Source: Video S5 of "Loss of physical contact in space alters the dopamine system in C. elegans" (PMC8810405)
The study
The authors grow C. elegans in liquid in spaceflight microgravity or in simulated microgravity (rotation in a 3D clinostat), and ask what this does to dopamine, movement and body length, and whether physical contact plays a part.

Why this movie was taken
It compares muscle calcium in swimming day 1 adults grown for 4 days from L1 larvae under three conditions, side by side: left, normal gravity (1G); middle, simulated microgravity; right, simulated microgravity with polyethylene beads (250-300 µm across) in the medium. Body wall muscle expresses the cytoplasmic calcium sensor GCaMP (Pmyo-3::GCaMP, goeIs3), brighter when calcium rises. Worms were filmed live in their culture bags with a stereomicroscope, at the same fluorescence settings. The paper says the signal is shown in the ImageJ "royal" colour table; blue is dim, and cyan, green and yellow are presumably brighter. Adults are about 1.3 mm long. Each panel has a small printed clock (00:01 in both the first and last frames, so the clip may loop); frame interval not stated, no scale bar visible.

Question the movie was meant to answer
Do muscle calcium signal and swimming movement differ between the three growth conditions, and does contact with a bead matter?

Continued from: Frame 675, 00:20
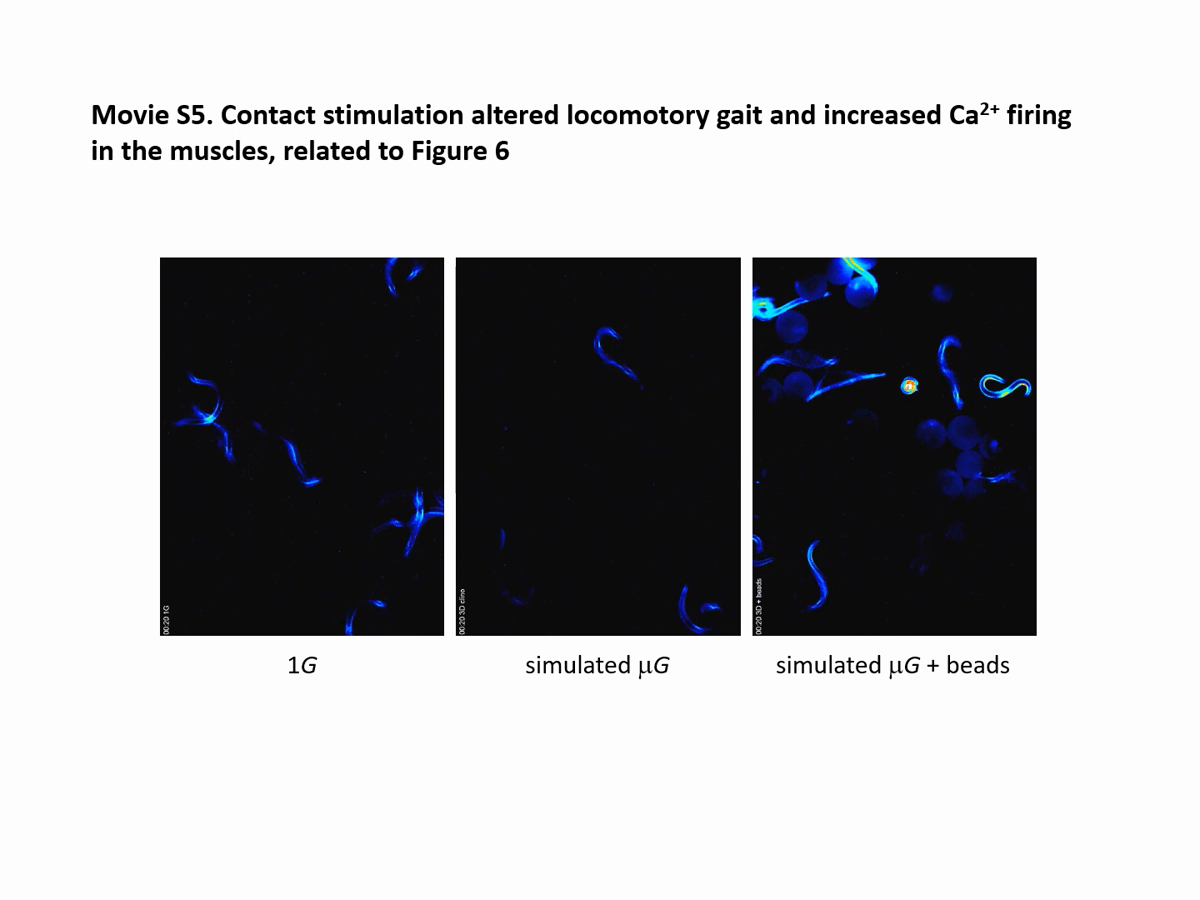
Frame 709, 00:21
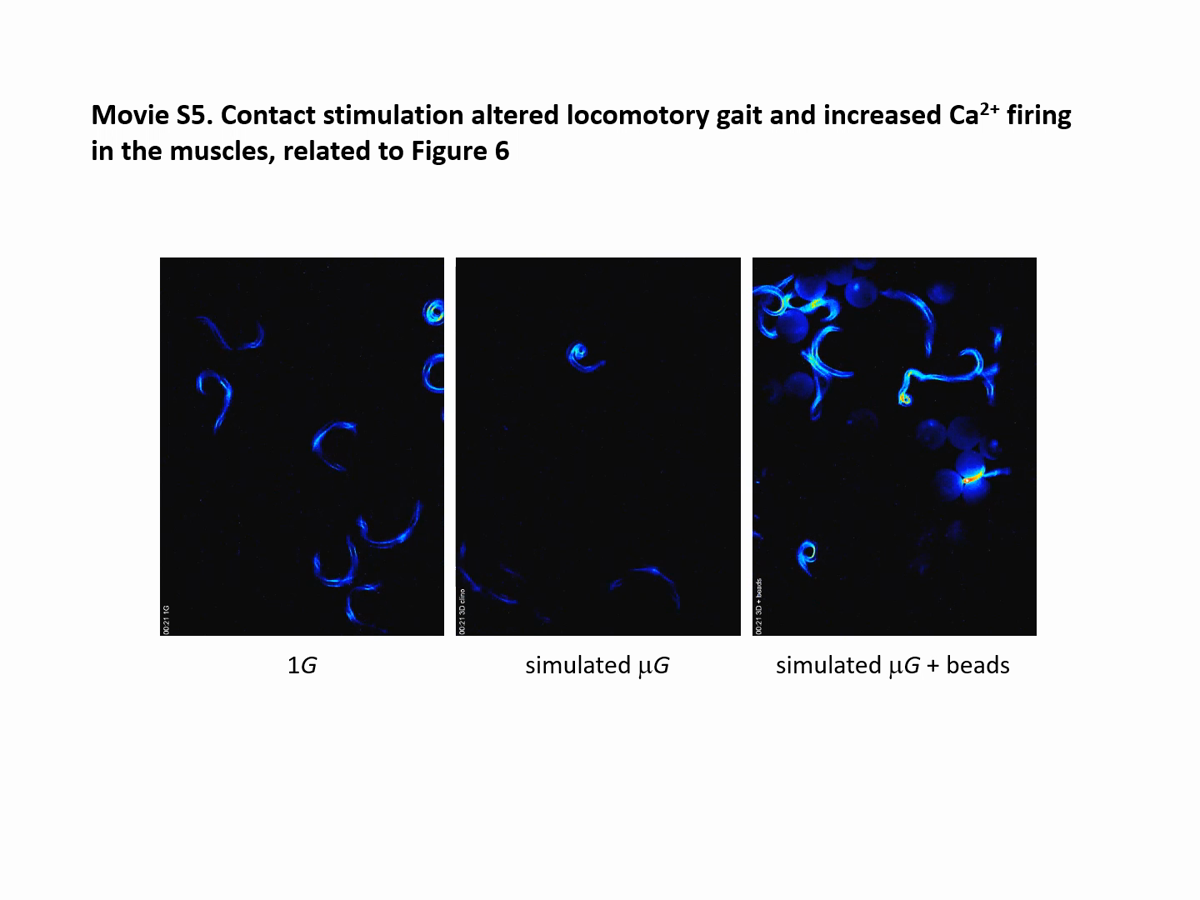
Motor circuits now drive one worm into the lower beads and another out of the upper ones, and high signal depends on where the body lies among the beads rather than on contact alone. The worm at the lower beads first rests an end against them while still dim. Then, within one image, an intense spot appears where that end reaches the gap between beads, and it lengthens as the worm pushes in, while the trailing part stays moderate. GCaMP3 can brighten this quickly, so load or touch could be exciting the wedged muscle, perhaps aided by touch-evoked dopamine. But the spot sits exactly where glowing beads surround the body, so focused or scattered light would look the same. The other worm leaves the upper beads in an open curve and fades as the beads around it lose their glow.

The compact knot stays bright for most of the interval, then unwinds toward a neighbour, leaving only one curled end hot. Another bead-group worm winds one end into a tight loop. A simulated-microgravity worm makes a similar one-ended coil but stays dimmer, so coiling does not account for the whole group difference; calcium, GCaMP level or depth may. The 1G worms keep cycling through C shapes and loops at moderate signal.

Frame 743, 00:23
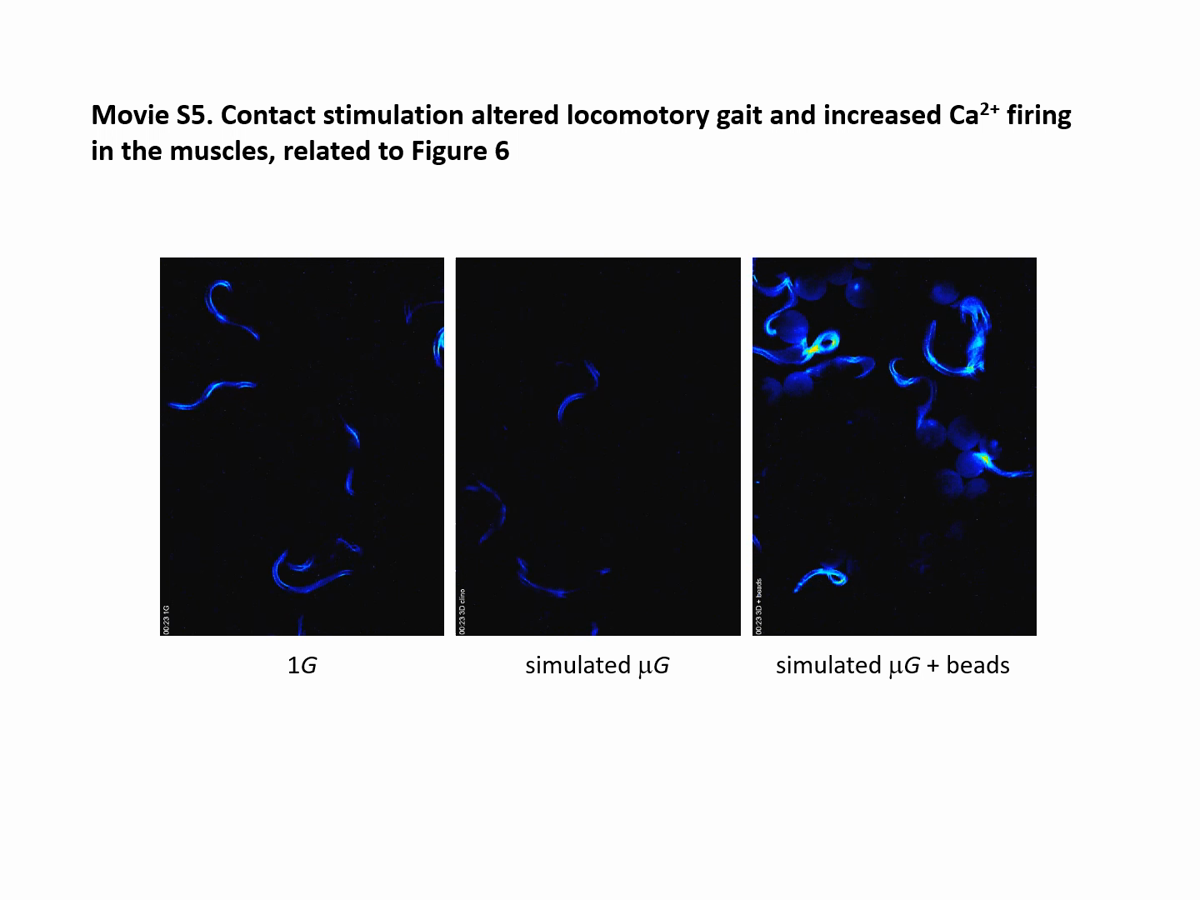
Motor circuits in the worm at the lower beads bend it deeply around a bead, and its muscle stays bright while its arms lie between beads. It hooks into a C, then forms a hairpin whose arms meet the beads while the turn projects into free liquid. As the arms slide out, the whole body dims within about a quarter of a second, even though one end still rests against a bead; when that end slips back between beads it is hot again in the next image. Touch alone therefore does not keep signal high, and the loss is faster than GCaMP3 normally fades, so light returned by the surrounding beads probably accounts for much of it, with load on wedged muscle a remaining possibility.

The formerly knotted worm extends without crossing itself and stays bright for roughly half a second, then hooks and finally dims in a shallow S. A lag of that length is what GCaMP3's own slow release of calcium would give (PMC4277086), so the lingering signal need not mean continued excitation. The simulated-microgravity worm holds its one-ended coil briefly, then passes through S, hook and nearly straight shapes, growing faint. 1G worms wind into rings and reopen at moderate signal, again showing that coiling is shared between groups.

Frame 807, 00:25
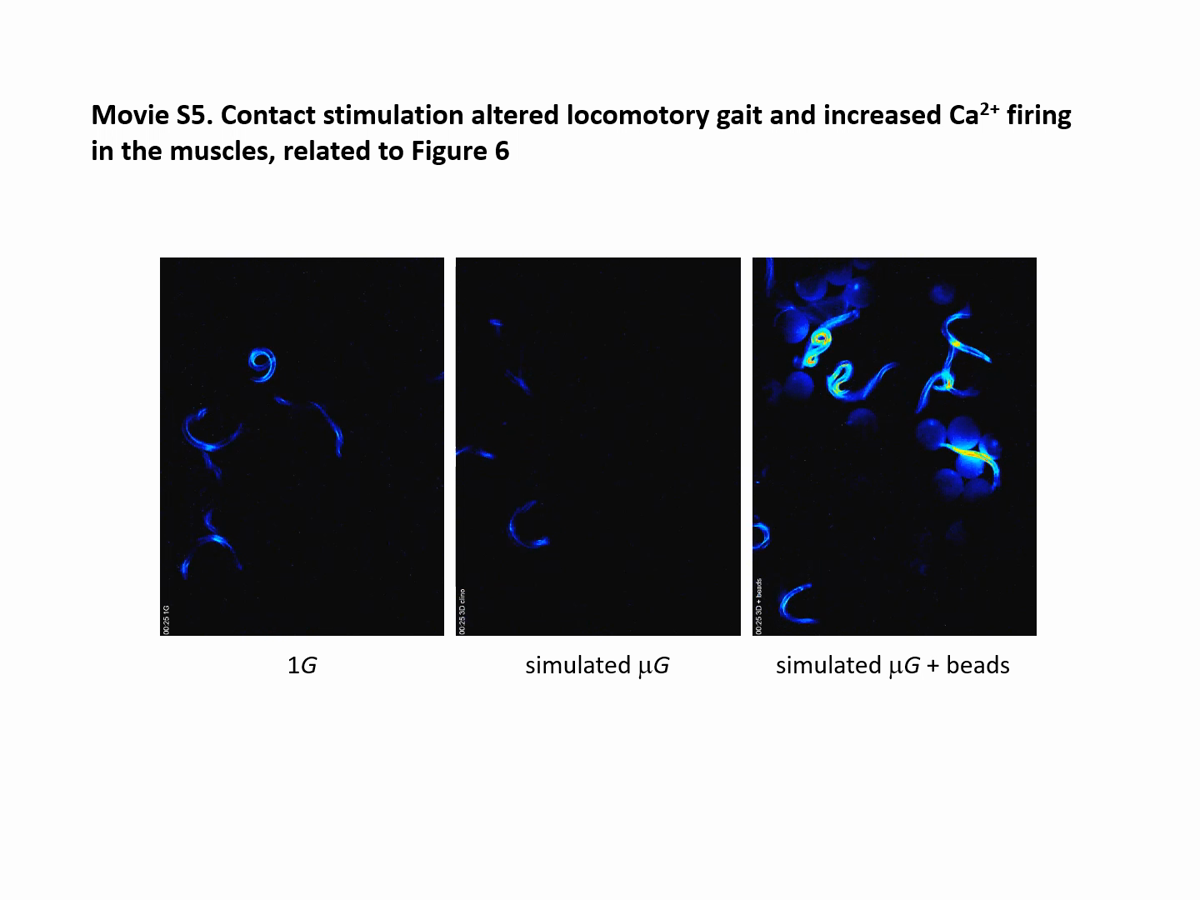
Motor circuits keep swinging the free end of the worm at the lower beads, while the muscle among the beads stays intensely bright. The free part changes from curved to nearly straight and then hooks around the outer bead. As it hooks, the hot stretch lengthens along an open body that does not cross itself, following the part that lies between beads. Signal that persists through several bend phases could mean sustained muscle excitation from load or touch. But GCaMP3 is slow enough to smooth over repeated strokes, and the beads brighten with the worm, so averaged calcium pulses and scattered light explain the persistence as well.

A useful comparison is the bead-group worm lower in the field, which has no visible bead beside it. It curls, opens into a C, straightens and curls again, but its signal stays mostly moderate, so growth with beads alone does not ensure peak signal. By the upper beads, another worm unfolds into a bright V, then knots again as neighbours crowd it.

1G worms wind into moderate rings, while several simulated-microgravity worms pass through C and S bends, still faint.

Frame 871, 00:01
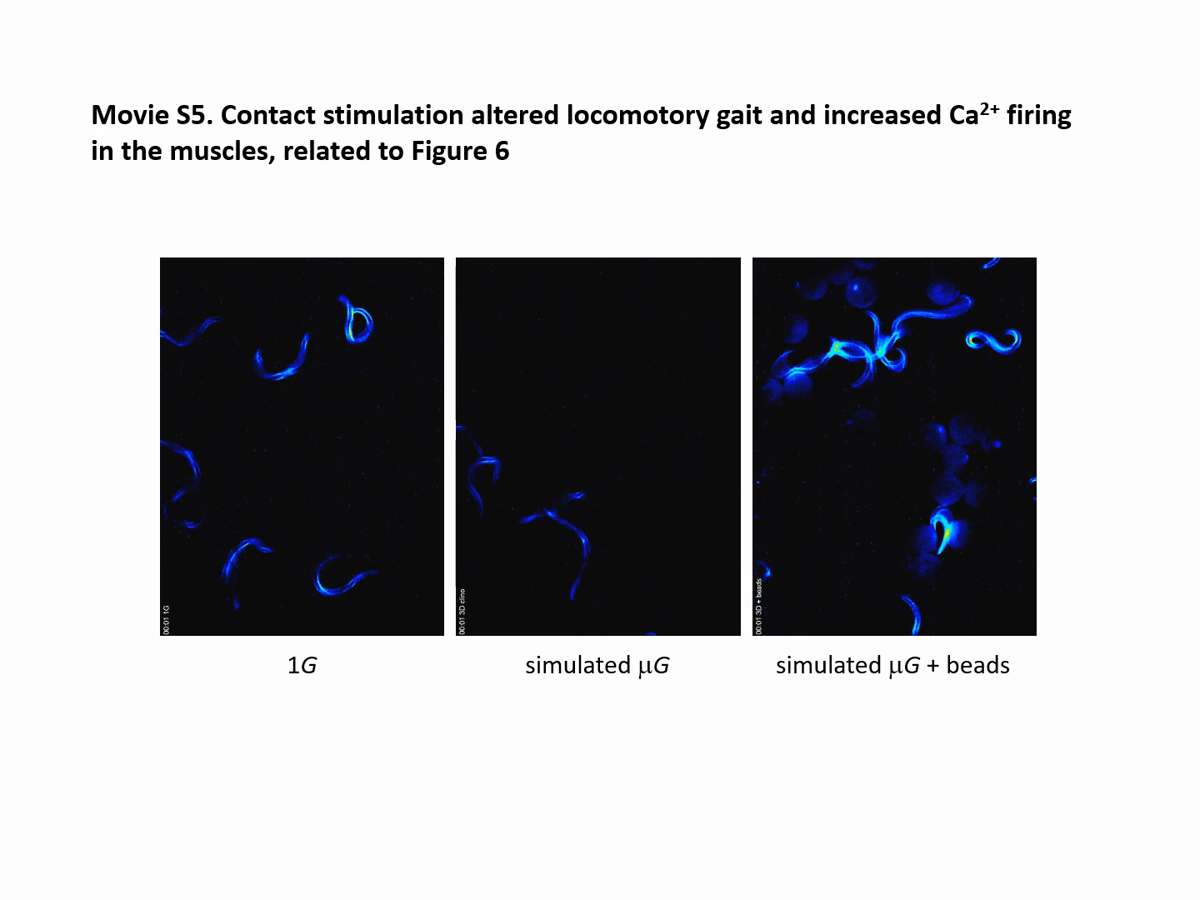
Motor circuits carry the worm at the lower beads upward through them as an open S, and its muscle is intensely bright where it passes between them: at one moment two hot patches lie in two separate gaps between beads. It then arches over the uppermost bead, hottest in the gap beside its neighbour, dims to a moderate level while still touching that bead, and slips out of view. As with the earlier threaded worm, the signal is set by position among the beads, so scattered light explains much of it, and a real calcium rise from load or touch cannot be separated here.

Among the upper beads, two worms hold tight, hot coils, while a worm away from the beads curls both ends without a hot core, so signal depends on how tightly muscle contracts and stacks. A 1G worm winds into a small bright knot and reopens, whereas simulated-microgravity worms make faint C and shallow bends.

The clock then returns to 00:01 and the opening hairpin and tight-S worms reappear, so the clip has restarted and that last jump is not behaviour. Over one pass, simulated-microgravity worms are usually dimmest and bead-grown worms brightest, but this cannot separate contact from GCaMP level or test dopamine.

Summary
Motor neurons alternately excite dorsal and ventral body wall muscle. Calcium triggers contraction, and GCaMP reports it: in a bead-group looper (00:01-00:03) the strip inside each open loop was hotter than the outer one, without stacking. Worms in all three groups kept bending throughout. 1G worms held C, S and loop shapes with moderate signal, plus brief bright coils. Simulated-microgravity worms bent mostly shallowly and faintly, but one wound into a bright ring around 00:18-00:19 and then faded, so its muscle could still contract strongly. Bead-group worms ranged from shallow swimming to coils held for about 3 s (00:18-00:21). Coils had the hottest cores in every group, through contraction and stacked tissue, and lost them on opening. Worms threading between beads were intensely bright in open postures (00:10-00:12, 00:21-00:26), but the hot stretch followed the gaps between beads and vanished faster than GCaMP3 fades, so returned light explains much of it. The closing 00:01 frame matches the opening one, so the clip restarts.

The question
Partly. Among open bodies clear of beads, typical bright-muscle level on the display scale was 41 in simulated microgravity, 67 in 1G and 79 with beads; the upper half of the scale was reached in 1%, 23% and 97% of images, though the last figure includes worms on beads. Movement also differed: open swimmers in the first two groups often reversed a bend within one or two images (about 0.13-0.27 s, near the sampling limit), whereas a bead-group looper took about 1.2 s per cycle. Coiling occurred in every group. Bright worms clear of beads (00:01, 00:14, 00:20) show that ongoing contact is not required, and worms touching beads could be dim (00:21-00:22), so growth history may matter more than immediate contact. GCaMP abundance, focus, overlap and scattered light remain unresolved, each condition shows one field, and dopamine was not tested.

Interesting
1. The signal of threading worms was set by position among beads. Trailing muscle dimmed within about 0.13 s of clearing a bead (00:10-00:11), while GCaMP3 needs about 0.5-1.1 s to lose half its signal (PMC4630588, PMC4277086). High confidence that optics contribute; low confidence about calcium under load. Test: add a calcium-insensitive red marker and use the ratio among non-scattering pillars, in wild type, *trp-4* (dopamine-neuron touch channel; PMC5370180) and dopamine-deficient *cat-2* worms.

2. Gait itself may set brightness. A slow sensor blurs rapid strokes and builds up during slow or held bends; in earlier work a filter of this kind was fitted to GCaMP3 amplitude against locomotion period (PMC4277086). Slower, deeper bending with beads could therefore look like more calcium. Moderate confidence. Test: compare groups at matched bend period and curvature with a faster sensor.

3. Some bead-group worms held compact knots while neighbours completed coil-and-release cycles (00:15-00:16, 00:18-00:21). Their circuits may enter a distinct state, perhaps prolonged one-sided contraction or co-contraction. The holding is clear; the mechanism is a guess. Test: track isolated worms with and without beads, and image dorsal and ventral muscle and motor neurons separately.

